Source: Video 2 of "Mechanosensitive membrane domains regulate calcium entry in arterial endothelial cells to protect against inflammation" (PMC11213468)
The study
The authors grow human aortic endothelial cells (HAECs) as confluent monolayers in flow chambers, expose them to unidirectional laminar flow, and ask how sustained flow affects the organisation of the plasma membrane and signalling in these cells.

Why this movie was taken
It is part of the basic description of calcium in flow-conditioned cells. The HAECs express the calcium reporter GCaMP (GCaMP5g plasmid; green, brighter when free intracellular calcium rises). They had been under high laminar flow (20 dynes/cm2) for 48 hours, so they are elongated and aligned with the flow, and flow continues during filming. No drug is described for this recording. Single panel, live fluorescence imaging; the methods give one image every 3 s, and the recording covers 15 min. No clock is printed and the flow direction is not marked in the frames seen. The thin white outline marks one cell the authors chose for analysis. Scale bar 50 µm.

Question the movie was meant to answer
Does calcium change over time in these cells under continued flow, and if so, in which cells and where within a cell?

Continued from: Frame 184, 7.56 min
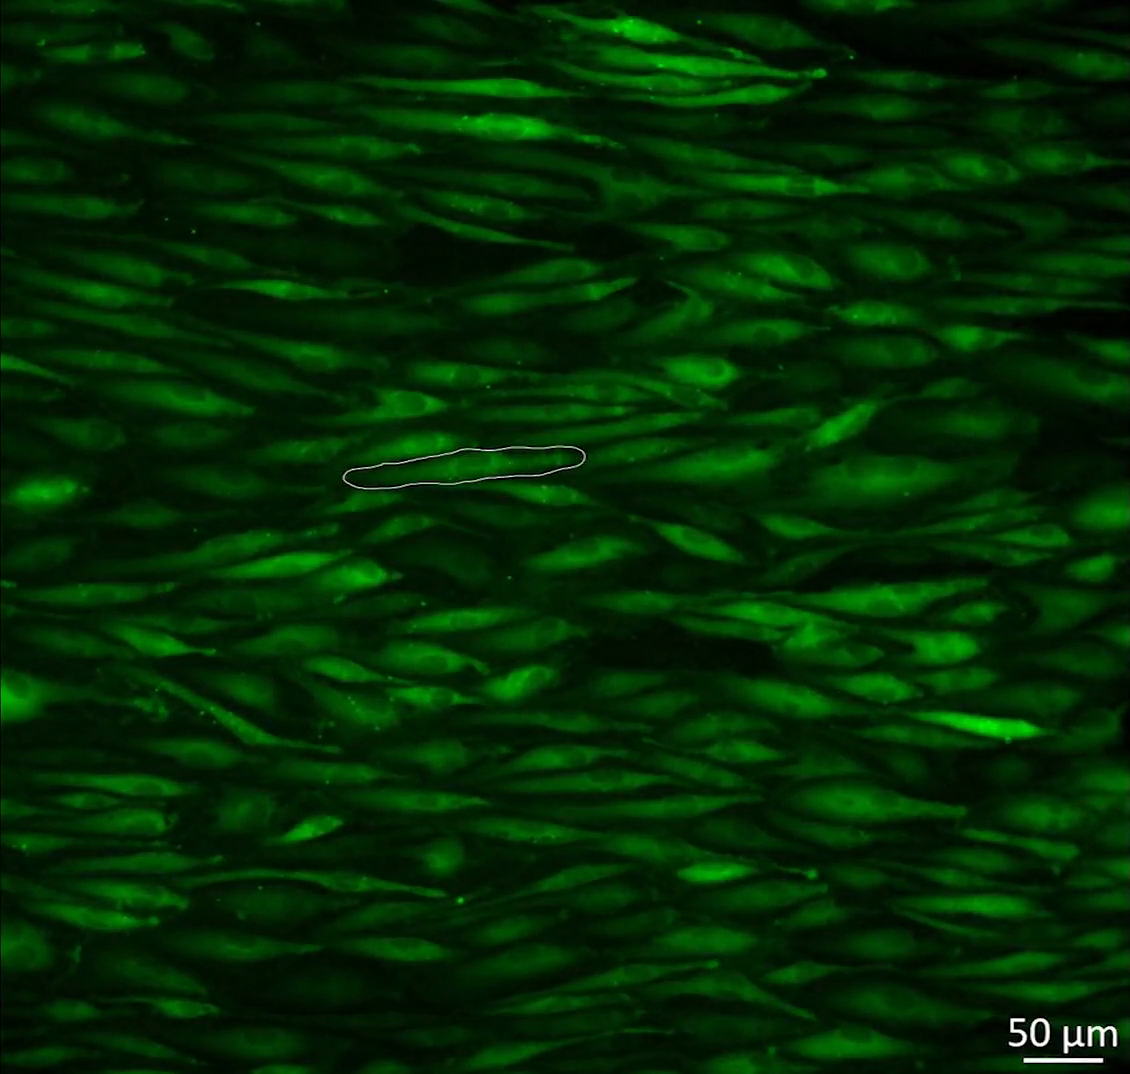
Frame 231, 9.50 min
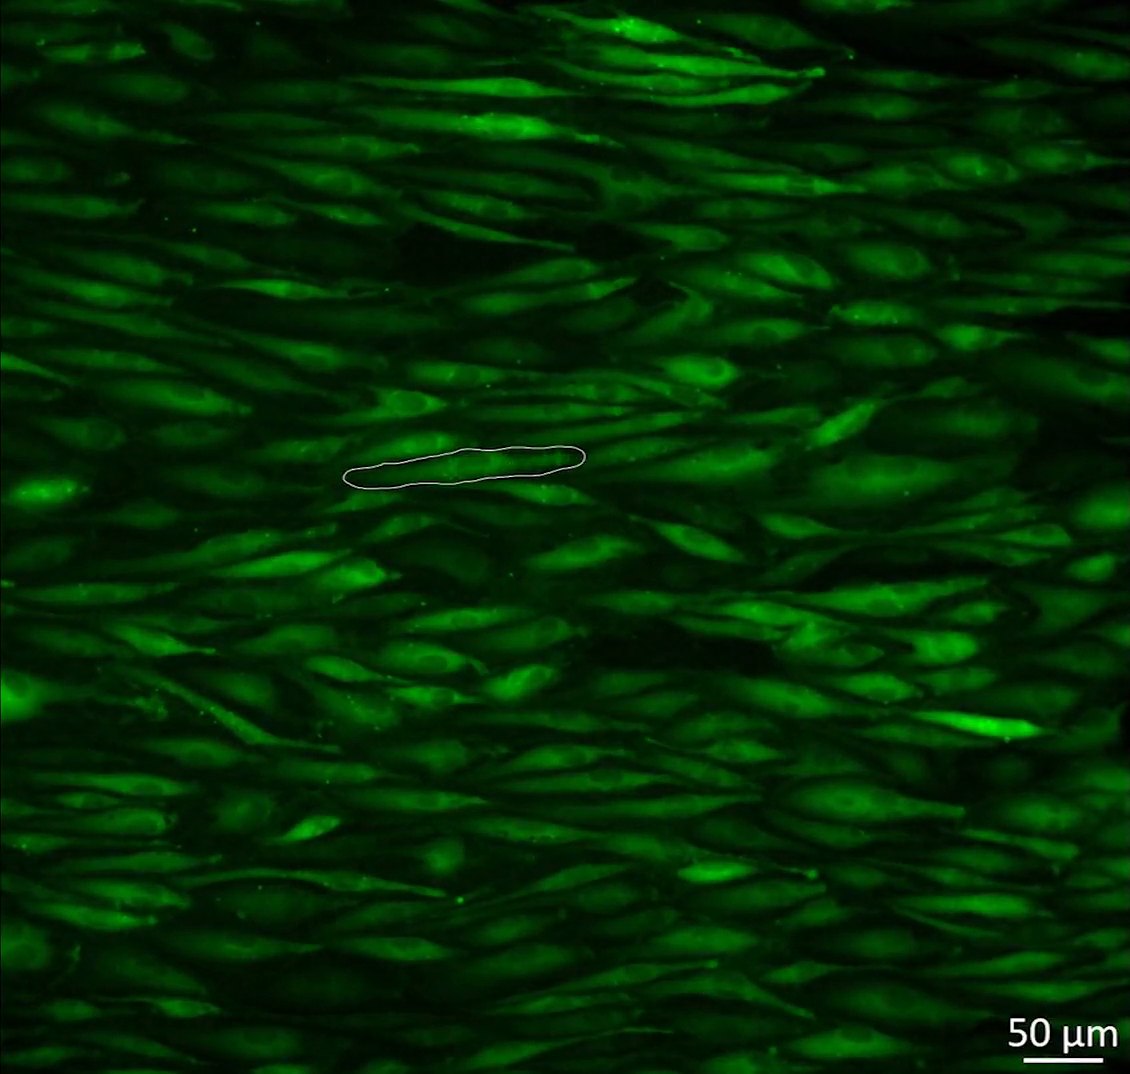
The endothelial cells resume local calcium firing after the lull, and the outlined cell fires again from the same downstream end. At about 7.9 min the tip of a cell in a bright group, which has been pulling back slowly since the start, flares to about twice its resting signal. A compact flash roughly 10 µm long follows at 8.18 min, where a cell tip meets the blunt end of a neighbour, and a thin streak at 8.43 min at the end of a dim cell near the outlined one. Another tip lights at 8.68 min and is still bright at 8.93 min, so some rises outlast 15 s.

At 8.93 min this tip, the outlined cell's end (about 1.5 times rest) and three other ends are lit in one image. They are far apart and the cells between them stay at baseline, so this looks like coincident independent firing, not a relayed wave, although a shared trigger is possible. All are dim again by 9.17 min, when only a weak spot shows, and nothing clear is visible now. The readable active ends again face downstream, which supports flow-set polarity. Probably channels or IP3 receptors are concentrated there, with pumps limiting spread.

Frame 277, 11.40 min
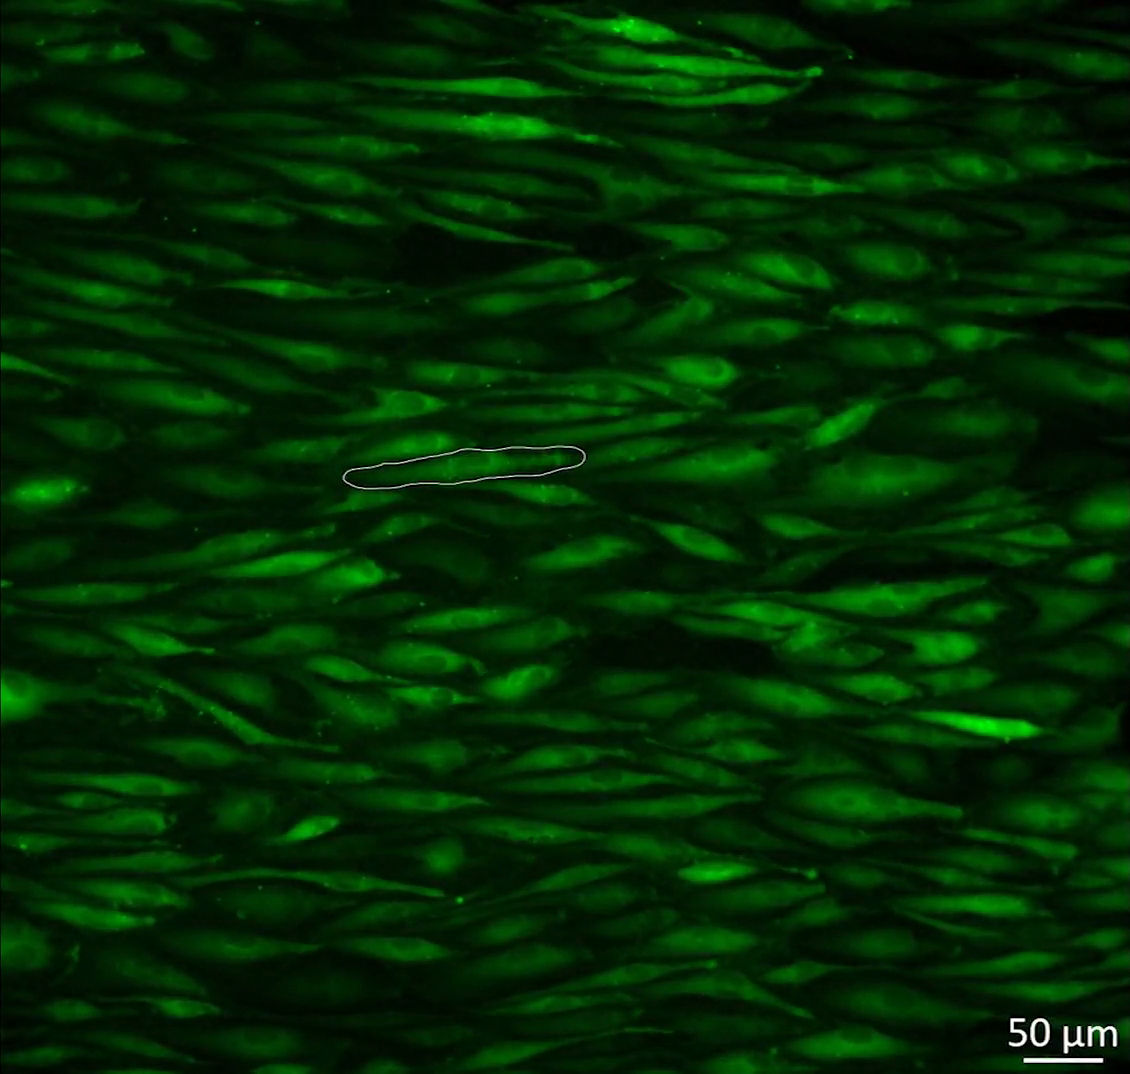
The endothelial cells spend most of these two minutes near resting calcium, broken by one clear local signal and by faint pulses in the outlined cell. At about 10.4 min a thin, bright GCaMP streak, roughly 15 µm long, lights a narrow margin bordering a very dark patch. It is absent in the images before and after, so the rise lasted under about 30 s, and neither the adjoining cell body nor the neighbours brighten. The streak is tilted from the common flow axis and follows an edge that is faintly visible before and after, which favours a membrane-edge signal over material carried past. Its sharp confinement fits a thin compartment where a few open channels could raise calcium steeply. The owning cell is unclear, so this event does not test the shared end polarity.

The outlined cell's downstream end rises weakly, by about 15-20%, near 9.9 and 10.9 min while its middle and opposite end stay flat. With the strong pulse at 8.93 min these come about a minute apart, so the site may be entering a regular series, perhaps paced by channel recovery or store refilling. One other tip that fired at 8.93 min also brightens weakly at 10.17 min.

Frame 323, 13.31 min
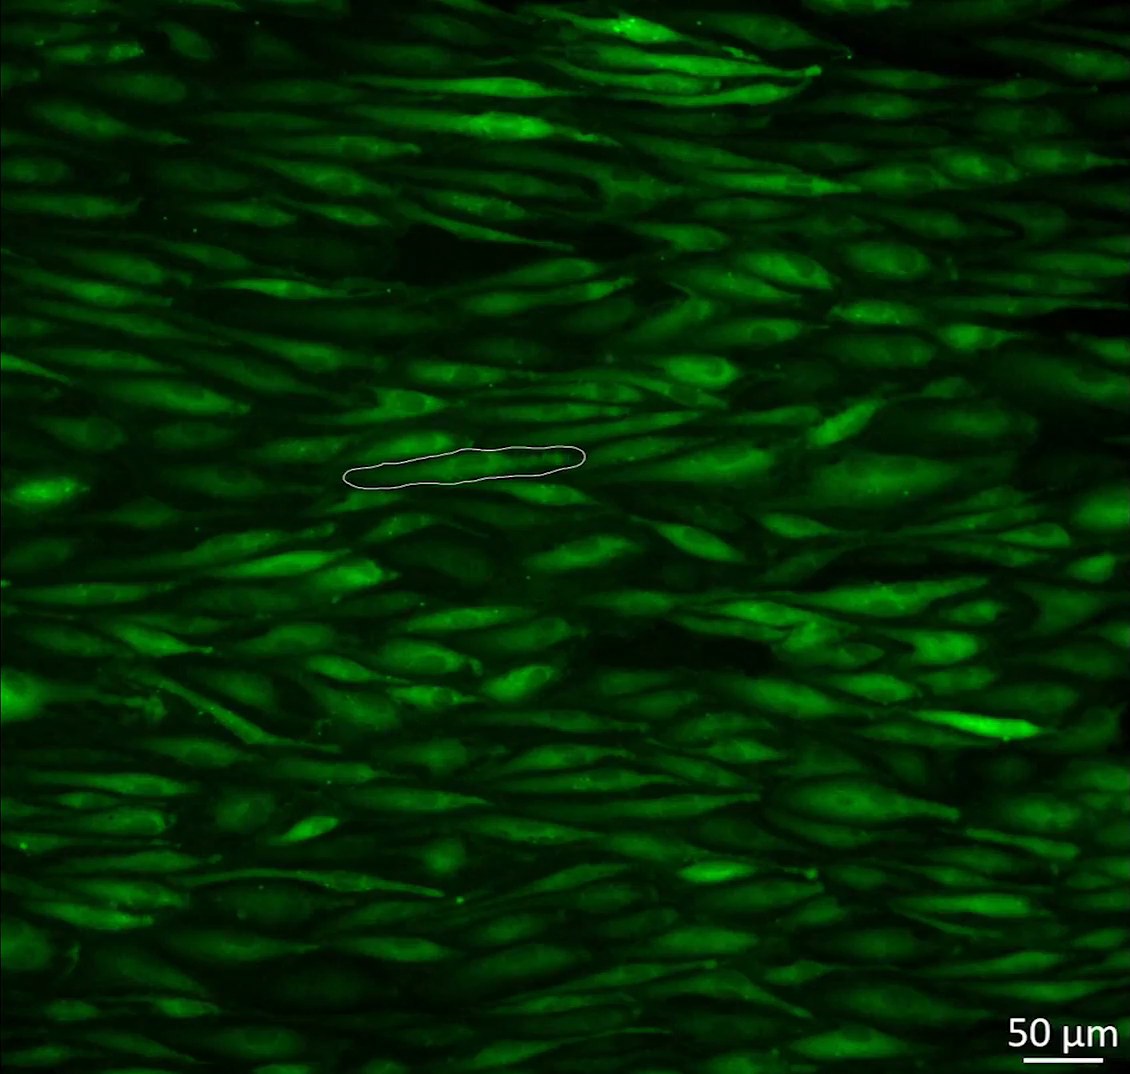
The outlined cell is now firing about once a minute from its downstream end. GCaMP brightens there clearly near 11.9 and 12.9 min and is at baseline between and after these pulses. Together with the pulse at 8.93 min and the weak rises near 9.9 and 10.9 min, that makes five events about a minute apart, against roughly four minutes between its earlier strong pulses. The cell's middle and opposite end stay steady, so no rise visibly travels along it. Probably channels stay clustered there, while pumps and local refilling or channel recovery set the pace; images 15 s apart limit how exact the rhythm can be.

Other cells mostly follow their own timing. At 11.65 min the tip abutting a neighbour's blunt end, first seen at 0.25 min, flares to about three times its resting signal. A different spindle tip lights at 11.9 min, a distant one flashes at 12.6 min facing the same way as the outlined cell's active end, and another tip lights at 12.9 min. All readable active ends are downstream ends, which strengthens the case for flow-set polarity, although GCaMP alone cannot identify the channel.

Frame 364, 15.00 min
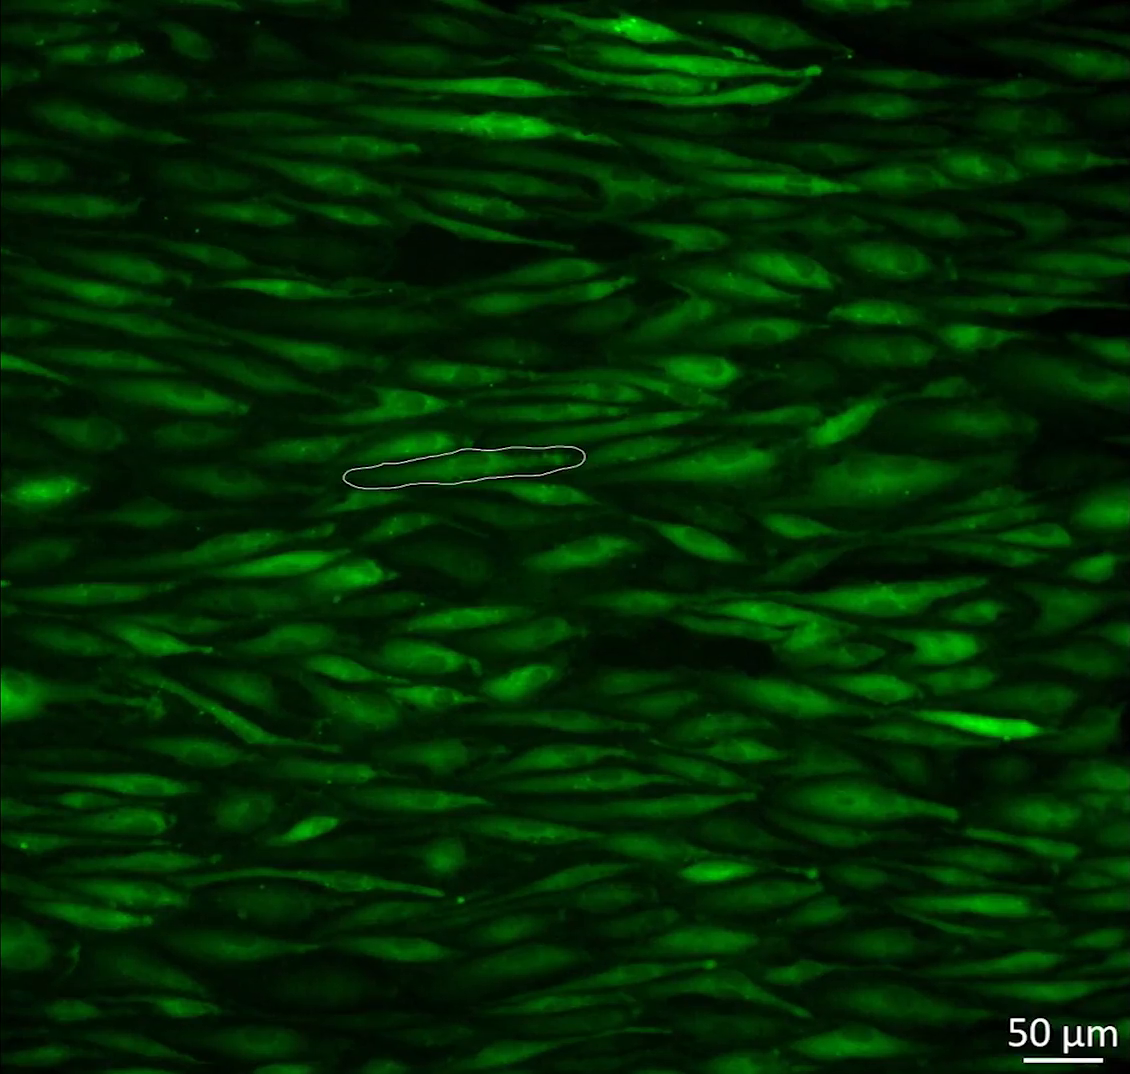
The endothelial cells fire two more strong local signals and end the recording near resting calcium. From 13.39 to 13.60 min a GCaMP flash roughly 15 µm long lights the downstream end of a dim cell well away from the outlined one, to about four times its resting signal. As it goes dark, the tip that fired at 0.25 and 11.65 min flares again, two minutes after its last pulse and just as strongly. No neighbour visibly follows either event. The outlined cell shows no clear further pulse when the next one-minute beat would fall, so its series has paused, and after about 13.9 min only weak glows appear at two tips.

Across the 15 min, calcium does change under continued flow, as brief, mostly unsynchronised signals at cell ends, while cell bodies stay near baseline. Repeated firing from one end, in the outlined cell and in several others, best supports specialised membrane sites, and the authors' companion view marks that end of the outlined cell as downstream. Probably clustered channels and local ATP open these sites and pumps confine the rise, but this movie does not identify the calcium source.

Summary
These aortic endothelial cells, aligned after 48 hours of high laminar flow, kept most of their cytosol near resting calcium and fired roughly 40 clear, local signals, mainly at one end of a cell. The outlined cell fired strongly from one end near 1.0, 5.0, 8.9, 11.9 and 12.9 min, with weak rises near 9.9 and 10.9 min, while its middle and opposite end stayed steady. Several other tips also fired repeatedly: one at 0.25, 11.65 and 13.64 min, one at 1.49, 2.23 and 4.21 min, one at 2.48, 3.47 and 6.2 min. Most signals were about 6-20 µm long and appeared in a single image. New images come only about every 15 s, so most lasted under about 30 s. No wave visibly crossed between cells.

In other endothelial work, flow triggers ATP release at caveolae-rich edges and calcium entry through P2X4, then a whole-cell wave (PMC6297820). Here the rise stays at the end. Clustered channels or IP3 receptors probably open there while buffers and pumps confine it. The movie does not show which channels or stores act, or whether eNOS responds.

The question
Calcium does change under continued flow, as brief rises in scattered individual cells at one end. The clearest evidence is repeated firing from the same end in the outlined cell and several others. In the authors' companion recording of the outlined cell this end is marked downstream, and other readable active ends nearly all face the same way.

The movie answers whether and where clearly, but which cells only partly: uneven reporter expression hides weak responders, and 15 s between images misses short events. It has no low-flow or stopped-flow period, so it cannot prove dependence on flow. A companion recording of one cell supports it: strong end flashes came under flow, none was detected during 30 min of static conditions, and weaker ones returned with flow. The calcium source remains unknown.

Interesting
1. The firing end may be a trailing end. One downstream tip withdraws about 14 µm in 15 min and itself flares at 7.9 min; elsewhere, signal loss between start and finish is commoner on downstream-facing than upstream-facing edges. In other work confluent endothelial cells polarise against flow (PMC3798183), and myosin traction evokes local Piezo1 calcium flickers in other cells (PMC6685976). Retraction: sure; link to calcium: weak. Track tips with a membrane marker and GCaMP, then block myosin or buffer calcium.

2. The outlined cell shifts from strong pulses four minutes apart to a series about one minute apart, then pauses. Local refilling or channel recovery could pace this. Reuse: sure; rhythm: moderately sure at this sampling. Image every second, vary shear, and compare apyrase, P2X4 or Piezo1 loss, and store depletion.

3. Five distant ends were lit in the same image at 8.93 min, just after a lull. It could be chance, or a shared trigger such as a flow fluctuation. Low confidence; record pump pressure with calcium and test for clustering in longer recordings.

